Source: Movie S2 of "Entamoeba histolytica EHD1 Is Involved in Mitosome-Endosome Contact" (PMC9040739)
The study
The authors work on Entamoeba histolytica, an anaerobic, single-celled parasite of the human large intestine. They tag the protein EHD1, a member of a family (C-terminal EH domain proteins) linked to endocytosis in other organisms, and use imaging and biochemistry to ask where it is in the cell and what it does.

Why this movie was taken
It is part of the basic description of EHD1 in living cells. It shows a live trophozoite (the feeding, motile stage) expressing EHD1 fused to green fluorescent protein (GFP-EHD1, green) after 24 of tetracycline induction (the caption omits the unit; presumably hours). Green is the only colour displayed; no second marker is shown, and the caption mentions no added endocytic cargo. The images are from a laser scanning confocal microscope, in a single panel, 100 frames. The frame interval and total duration are not stated and no clock is printed. Scale bar 5 µm.

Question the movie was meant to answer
Where in the living cell is the GFP-EHD1 signal, is it even or uneven, and does its distribution change over time?

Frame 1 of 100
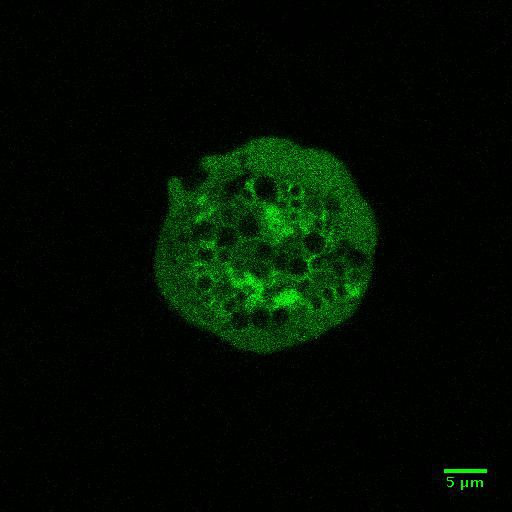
The Entamoeba trophozoite feeds by continually folding its surface inward, taking up fluid by macropinocytosis and particles by phagocytosis, then passing them through endosomes to digestive vacuoles. EHD proteins studied in other organisms are dynamin-related ATPases that assemble into filaments on membranes and tubulate them (PMC9741607), and they can exchange with a cytosolic pool. GFP-EHD1 lets us ask which membranes the amoebic protein occupies, and whether it stays there.

Here the cell, about 26 µm across, holds EHD1 in at least two pools. A diffuse, probably cytosolic pool fills the organelle-poor ectoplasm out to the edge, about 1.3 times brighter in the broad ectoplasm on one side than along the opposite margin, with no enrichment at the plasma membrane. The endoplasm is crowded with vacuoles up to roughly 2.5 µm wide whose lumens exclude the protein. EHD1 concentrates between them in irregular patches, probably clustered small vesicles or tubules too fine to resolve, and forms partial rims around a few vacuoles while most lack one. That selectivity suggests recruitment to particular compartments or stages, although cytoplasm squeezed between vacuoles could mimic a weak rim.

At one margin, two short projections flank a notch. This could be a forming macropinocytic cup or simply ruffling; EHD1 there is no brighter than in neighbouring cytoplasm.

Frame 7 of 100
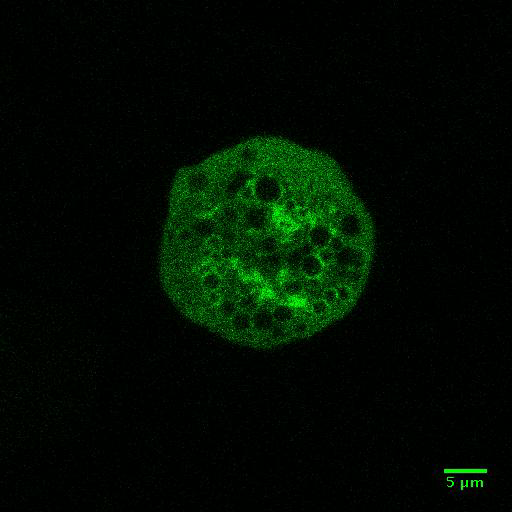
The trophozoite folds its surface over a gap and may have swallowed a gulp of fluid. The two projections beside the notch draw together over the first few frames, and by about frame 4 a band of cytoplasm closes off a rounded, EHD1-poor space roughly 2 µm wide beneath a smoothing margin. From frame 5 its contrast fades steadily, its centre rising from about a quarter to over half the cytosolic brightness by frame 7, so the space is shrinking, leaving this plane or being filled by the converging lips. Actin-driven macropinocytosis fits, as does a ruffle folding flat.

EHD1 does not gather on the closing lips or around the space, whose surround stays at about cytosolic level. In another movie of this study, where dextran marks swallowed fluid, EHD1 surrounds fluid-filled compartments at two to three times the cytosol. Either this compartment had not yet matured enough to recruit it, or it never sealed.

Deeper in, the large EHD1 patches persist with only modest reshaping, as would a stable membrane cluster. One vacuole keeps its bright arc throughout, even as it shifts among its neighbours, and the rim extends further around it by the end. That persistence argues for membrane-associated EHD1 rather than squeezed cytoplasm.

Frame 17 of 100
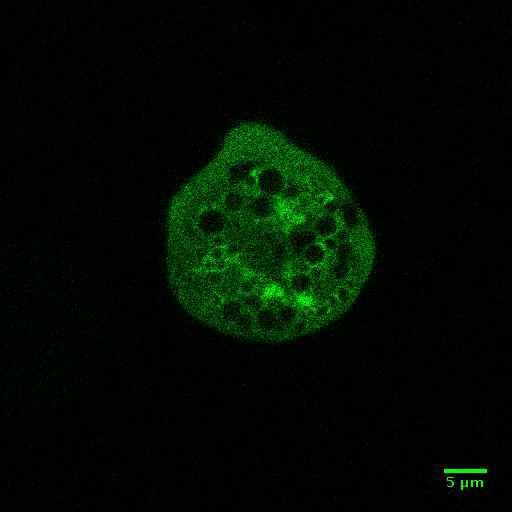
The trophozoite draws in its rear, then pushes out a blunt, bleb-like pseudopod. Before any protrusion its cross-section shrinks gradually by nearly a tenth and the rear margin retreats about 1.3 µm, possibly contraction building pressure, although sinking out of this plane could contribute. The front stays put until frame 16; one frame later a lobe about 6 µm wide stands nearly 2 µm proud. Entamoeba is known to form fast blebs at its leading edge (PMC6117912), and in other blebbing cells cytosol flows behind membrane freed from the actin cortex; the sudden onset and vacuole-free lobe fit that. Diffuse EHD1 fills it without lining its membrane, as expected of a mobile cytosolic pool.

The presumed macropinosome merges into the surrounding cytoplasm by about frame 10, so it may have shrunk, moved out of this plane or reopened; I cannot tell.

Inside, EHD1's association with vacuoles looks stage-dependent. A streak caps a vacuole as it becomes rounder and more distinct around frames 10–12, then has largely faded by frame 17, suggesting release, although the vacuole may simply have shifted through the focal plane. The previously noted arc endures on its vacuole, while the elongated EHD1 cluster thins, leaving two compact bright spots.

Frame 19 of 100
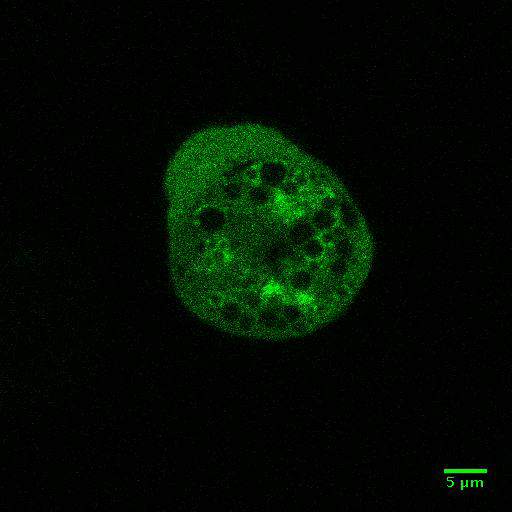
The trophozoite extends its leading front by adding a second bleb beside the first. The original lobe's tip has stopped advancing, while the neighbouring margin bulges as a shoulder in frame 18 and swells a further few micrometres by frame 19, merging both into one vacuole-free cap about 14 µm wide. Detachment of membrane from cortex probably spreads sideways, with cytosol filling the gap. EHD1 again fills the cap evenly, about 1.6 times brighter than the organelle-poor margin at the opposite flank and rear, with a sharp step where the cap meets the old cytoplasm. Fewer small, unresolved organelles in fresh cytosol could explain this, as could a thinner cell at the rear. A remnant of the old cortex could be holding the vacuoles back, but actin is unlabelled.

Behind this front, the two compact EHD1 clusters hardly move. The long-lived arc is now weaker on its original vacuole, and the strongest signal instead encircles a much smaller neighbour. EHD1 may be shifting between touching membranes, perhaps at a budding or docking site, though a small change in focal plane could look the same.

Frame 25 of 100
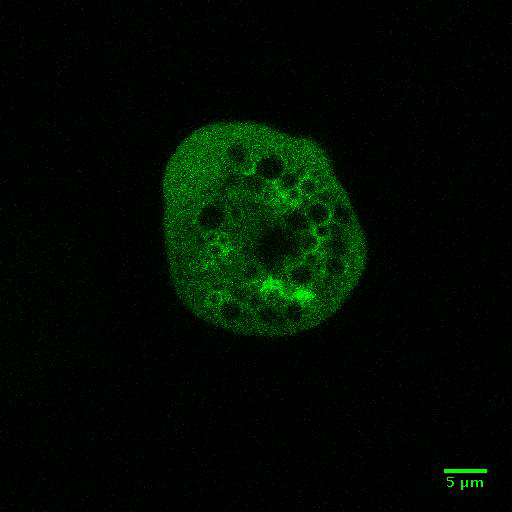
The trophozoite continues widening its front with another local bulge. Beside the existing cap, its flank stays smooth through frame 22, then a shoulder rises at frame 23 and reaches about 6 µm across by frame 25, while the notch on the cap's other side smooths out. This fits repeated blebbing, with the far margin drawing in slightly as cytosol moves forward. Diffuse EHD1 again fills the bulge without lining its membrane.

Organelles now start entering the cap: a vacuole appears faintly in it at frame 24 and clearly at frame 25, so whatever held them back is probably loosening, although the vacuole may have risen from another plane.

Near the new shoulder, the broad EHD1 patch gives way to separate rims around small vacuoles, suggesting that part of it was vacuole membrane packed too tightly to resolve. The two compact clusters persist. A central EHD1-poor area roughly 4–5 µm wide becomes clearer, possibly the nucleus or a large vacuole entering focus.

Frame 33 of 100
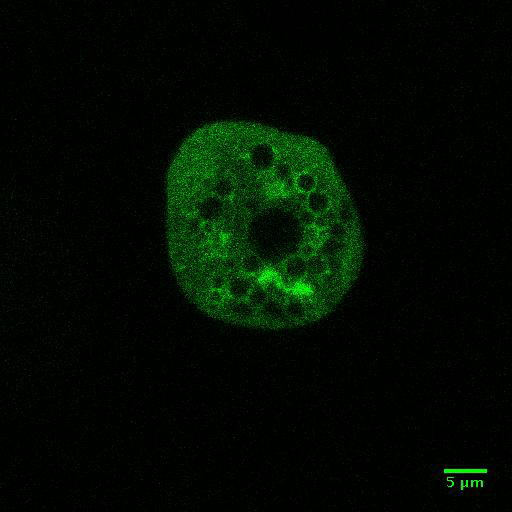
The trophozoite pauses its blebbing: its front barely moves and the rear draws in a little under 1 µm, while organelles keep mixing into the former cap. The large vacuole near the front advances about 1.7 µm, and another dark vacuole appears along the cap's inner edge from about frame 29. The vacuole seen entering earlier fades by frame 30, probably by leaving this plane.

The central EHD1-poor area sharpens into a disc about 6 µm wide, larger than any vacuole and without an EHD1 rim. It is probably the nucleus moving into focus, as its size fits and a GFP fusion this large should be excluded, but without a DNA stain a big vacuole remains possible.

Near the frontal shoulder, EHD1 forms a clearer, nearly complete ring around one vacuole, which also looks larger by frames 32–33. Recruitment during swelling or fusion could explain this, as could a better-centred section. The adjacent larger vacuole at the front carries only a spot of EHD1 beside it and a short, faint flank arc, supporting selective binding. The two bright clusters persist beside the presumed nucleus, so EHD1 there is long-lived at least as an assembly.

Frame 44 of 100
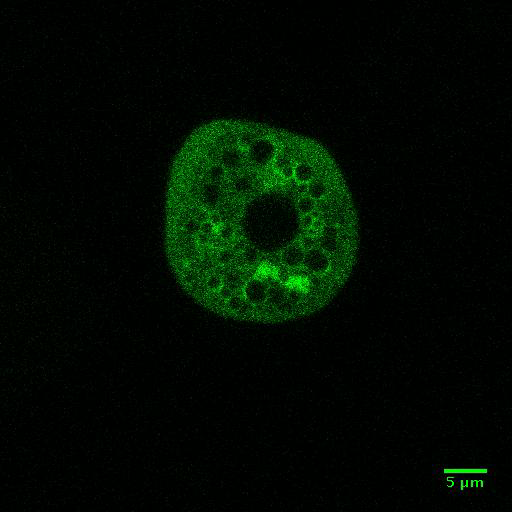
The trophozoite stays in its paused state, but its endomembranes keep rearranging. The outline has only smoothed at the old frontal shoulder and drawn in slightly at the rear, while more vacuoles appear in the former cap, so organelle mixing continues without new blebs. The diffuse EHD1 evens out too: the margin opposite the cap brightens toward the cap's level, as expected if small organelles and cytosol are being stirred together.

EHD1's vacuole association proves both lasting and changeable. The ring near the shoulder stays nearly complete through about frame 42, while its vacuole hardly grows, which weakens the idea of recruitment during swelling. By frame 44 it is patchier, and a small adjoining vacuole carries a rim. The large frontal vacuole gains a clearer partial arc on the side facing that ring from about frame 40. On the other flank, a patch resolves around frames 37–40 into rims on vacuoles about 1 µm wide, again suggesting that patches include packed vacuole membrane.

Beneath the two persistent clusters, a vacuole becomes larger and clearer by frame 39 as its neighbour disappears; this could be fusion, displacement or focus. The presumed nucleus is sharper and still lacks an EHD1 rim.

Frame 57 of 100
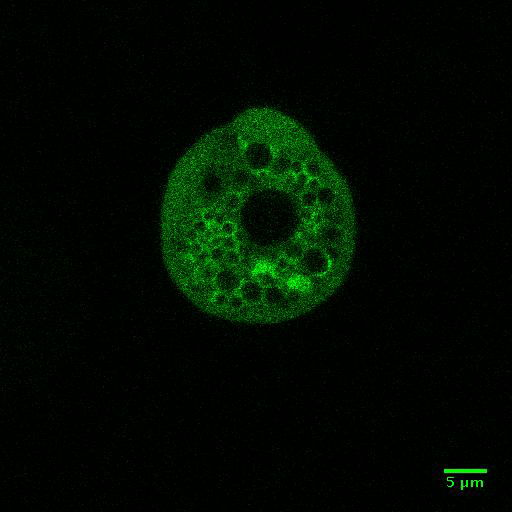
The trophozoite resumes blebbing after its long pause. Its margin stays smooth through frame 55, then by frame 57 a lobe about 10 µm wide rises above the large frontal vacuole. That vacuole stays at the lobe's base, so organelles again lag behind the inflowing cytosol, and diffuse EHD1 fills the lobe without lining its membrane. The abrupt onset supports pressure-driven release over gradual extension.

EHD1 also builds up on one vacuole near the lower cluster: a weaker rim gives way to a clear arc on the side facing the cell edge from frame 49, which sharpens into a crescent by frames 55–57. A small vacuole touches only its upper end, and the crescent is about twice as bright as the brightest open cytosol, so local recruitment is much likelier than squeezed cytoplasm; it perhaps marks a membrane domain for tubulation or budding.

The frontal-shoulder ring, patchy at frame 44, recovers by frame 48, but by frame 55 several small, rimmed vacuoles occupy its place. That could be fission or simply replacement from another plane. The opposite flank increasingly resolves into a honeycomb of small, EHD1-edged vacuoles.

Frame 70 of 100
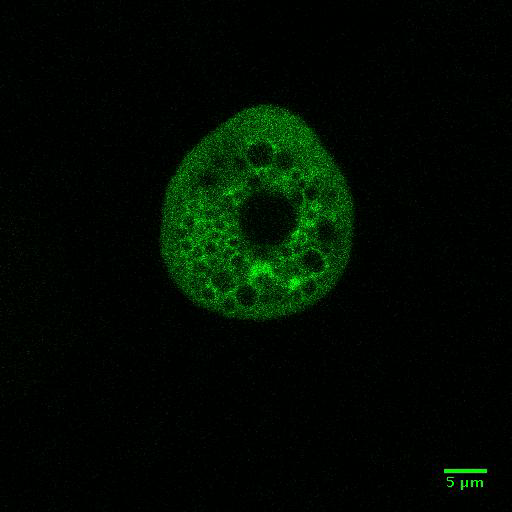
The trophozoite stops advancing and absorbs its new bleb into the body. The lobe's tip hardly moves after frame 57, while the notches at its base flatten by about frame 66, leaving a smooth, tapered front. This probably reflects a cortex reassembling under the bleb and pressure evening out, though actin is unseen. The large frontal vacuole stays behind, so the tip remains organelle-free.

EHD1's crescent weakens. It peaks around frame 58 and stays strong until about frame 63, then thins; around frames 66–68 a fine EHD1 streak runs from that vacuole's edge toward the lower cluster, and by frame 70 only a faint, more even rim remains. EHD1 may be leaving along a tubule or contact linking the two, or simply dispersing. The vacuole's cross-section also narrows slightly at frames 68–70, so a focus shift probably contributes.

The upper cluster meanwhile becomes an arch over an adjoining vacuole, while the lower one dims slightly. A small patch beside the presumed nucleus brightens by frames 63–66, then thins to a streak by frame 70. EHD1 on the frontal vacuole moves from its flanks to a distinct underside arc, so binding sites on one vacuole change over time.

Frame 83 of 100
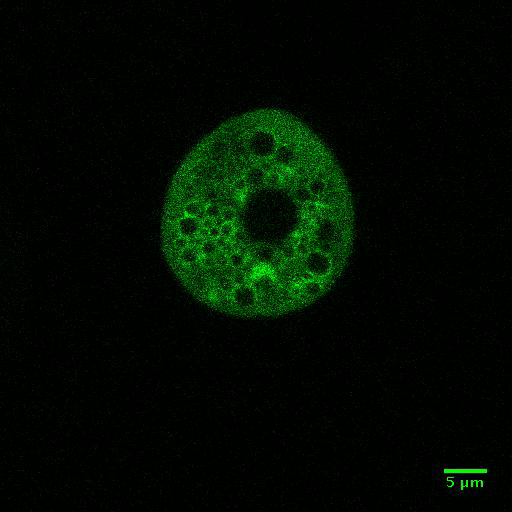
The trophozoite has settled into a quiet, egg-shaped state, while its endoplasm keeps catching up with the old bleb. The tip draws back about half a micrometre and the large frontal vacuole moves forward about 1.3 µm, so the organelle-free cap shrinks without new blebbing. The underside EHD1 arc on that vacuole fades after about frame 77, leaving only a faint one on its flank.

EHD1's two long-lived clusters now part ways. The upper arch stays bright and in place, whereas the lower cluster stretches by frames 72–74 and breaks into faint streaks by frames 81–83. The neighbouring vacuole regains an outward-facing arc from frame 72 to about 77, weaker than the first crescent and rotating toward the rear, so that side of the vacuole shows EHD1 repeatedly. EHD1 may pass between the two, but separate binding or a tilt out of focus would look similar, and the vacuole's section widens again as the arc returns.

In the honeycombed flank, one vacuole appears larger, about 2 µm, by frame 83, with a bright EHD1 spot where it meets a neighbour. This may mark docking or fusion, although no merging is visible.

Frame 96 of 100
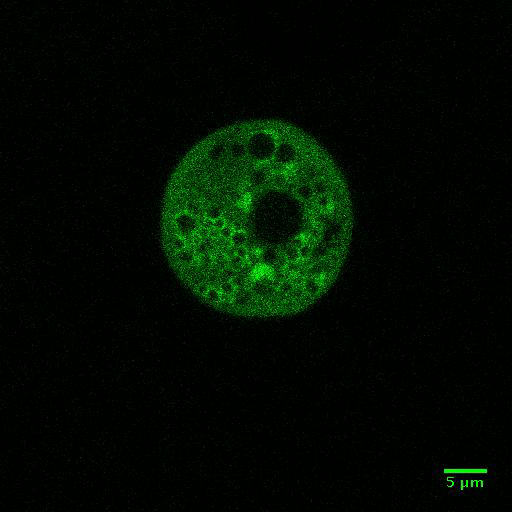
The trophozoite finishes retracting its old front and becomes nearly circular in section. The tip draws in about 1.2 µm while the rear stays put, and vacuoles now sit beside the large frontal one, so the organelle-free cap is almost gone. Cortical tension probably rounds the cell up with no new bleb opposing it.

Two vacuoles over 2 µm wide, one at the rear and the crescent-bearing one on the flank opposite the honeycomb, shrink in section and fade by about frame 92, and the presumed nucleus soon shows a slightly smaller cross-section. Such scattered changes fit a shifted optical section better than simultaneous fusion or emptying. The crescent's story therefore ends because its vacuole leaves view, not because EHD1 is seen to leave it. The same caution applies to the small EHD1-rimmed vacuoles appearing near the rear from frame 92.

EHD1's arch draws into a compact cap as the vacuole beneath it dims, yet stays the brightest structure. A second, smaller cluster meanwhile grows beside the presumed nucleus on the side facing the front, exceeding twice the cytosolic level by frame 90, so clusters can build up as well as break up, focus permitting. The frontal vacuole's one-sided EHD1 arc is distinct at frames 90–94. The plasma membrane still shows no enrichment.

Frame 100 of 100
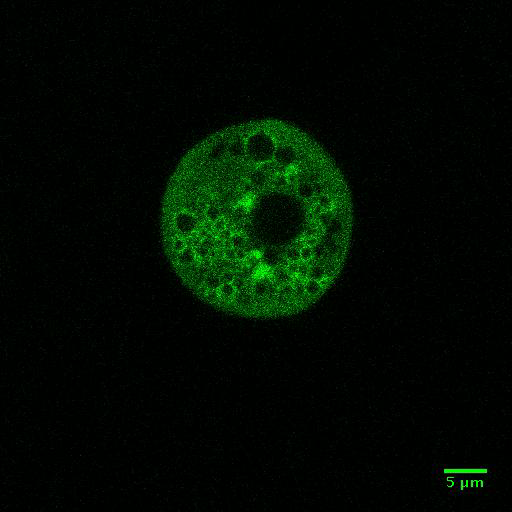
The trophozoite stays rounded and does not bleb again, while EHD1 keeps redistributing among its endomembranes. The frontal vacuole's one-sided arc becomes thin EHD1 segments on both flanks by frame 100, with little change in vacuole size. This fits more binding sites being occupied without obvious fusion, although a better-centred section could contribute.

A vacuole is visible again beneath the bright EHD1 cap from frame 97, so its earlier dimming was probably movement or focus rather than loss of the cap's partner. By frame 100 a small EHD1 spot near the presumed nucleus almost joins that cap, perhaps as clustered tubules or vesicles. The newer cluster on the nucleus's other side brightens further, to about two and a half times the cytosol.

Across the movie, EHD1 combines a diffuse, probably cytosolic pool that becomes more even, long-lived clusters that can fade or build up, and intermittent vacuole rims, without visible plasma-membrane enrichment. That pattern fits selective, reversible recruitment to endomembranes, but without cargo or compartment markers their identity and EHD1's action there remain open.

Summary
An Entamoeba trophozoite moves by pushing cytosol into blebs and feeds by internalising membrane, which its endosomes and vacuoles sort and recycle. EHD1 probably exchanges between cytosol and some of these membranes. By about frame 4, a marginal notch closes over a space that fades by about frame 10, without EHD1 enrichment; whether fluid was swallowed is uncertain. The rear draws in, then from frames 16–25 the cell extends successive blebs, each appearing within a frame or two, which diffuse EHD1 fills while organelles lag behind. Blebbing then pauses, organelles mix into the old cap, and a 6 µm disc that is probably the nucleus sharpens (frames 25–44). A new bleb rises by frame 57, is absorbed by about frame 70, and the cell is nearly circular in section by frame 96. Over the whole movie its section shrinks by about a sixth. EHD1 marks patches and some vacuole rims throughout. One crescent appears at frame 49, peaks around 58, fades by 70 and partly returns at 72–77, before its vacuole leaves view near 92. One of two bright clusters breaks up by frames 81–83, the other persists to frame 100, and a smaller one builds beside the presumed nucleus (75–100). The movie gives no real time scale.

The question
GFP-EHD1 is uneven. A diffuse, probably cytosolic pool reaches the cell edge, while brighter patches and partial rims lie among endoplasmic vacuoles (frames 1, 44, 70, 100). Vacuole lumens and the presumed nucleus are EHD1-poor, and the plasma membrane shows no visible enrichment, even on blebs (frames 19, 57). The distribution changes: crescents come and go (49–77), clusters reshape, disperse or build up (70–100), and the diffuse pool, about 1.6 times brighter in the fresh cap than at the opposite margin at frame 19, becomes nearly even by frame 100. The movie answers clearly that the signal is uneven, but only partly how it changes, because single-plane imaging confuses recruitment with focal movement. Without markers, it cannot identify the compartments or show what EHD1 does; in the study's dextran movie, EHD1 does surround fluid-filled compartments, at two to three times the cytosolic level.

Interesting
1. EHD1 occupies only part of some vacuoles' rims, and one crescent, about twice as bright as any open cytosol, fades and partly returns (frames 49–77). This could mark a domain for budding, docking or tubulation. Partial rims are fairly certain; the return may be partly focus, and the function is a guess. Fast volumetric imaging with fluid tracer, Rab or phosphoinositide markers, plus an ATPase-mutant EHD1, would test it.

2. A bright EHD1 cluster persists near the presumed nucleus while its shape and neighbouring vacuoles change (frames 1–100), as its twin breaks up and another builds. It may be a lasting recycling hub supplied by rapidly exchanging protein, or an overexpression aggregate. Persistence is fairly certain, identity is not. Photobleaching, correlative electron microscopy and endogenous-level tagging would separate these.

3. Organelles stay out of fresh blebs and enter later (frames 17–44, 57–96), and diffuse EHD1 meets the old cytoplasm there at a sharp step in brightness. A residual cortex may hold organelles back until it disassembles. The delay is clear, though some entries may be focal shifts; the mechanism is a guess. An actin reporter imaged with vacuoles in three dimensions, with and without actin or myosin inhibitors, would test it.

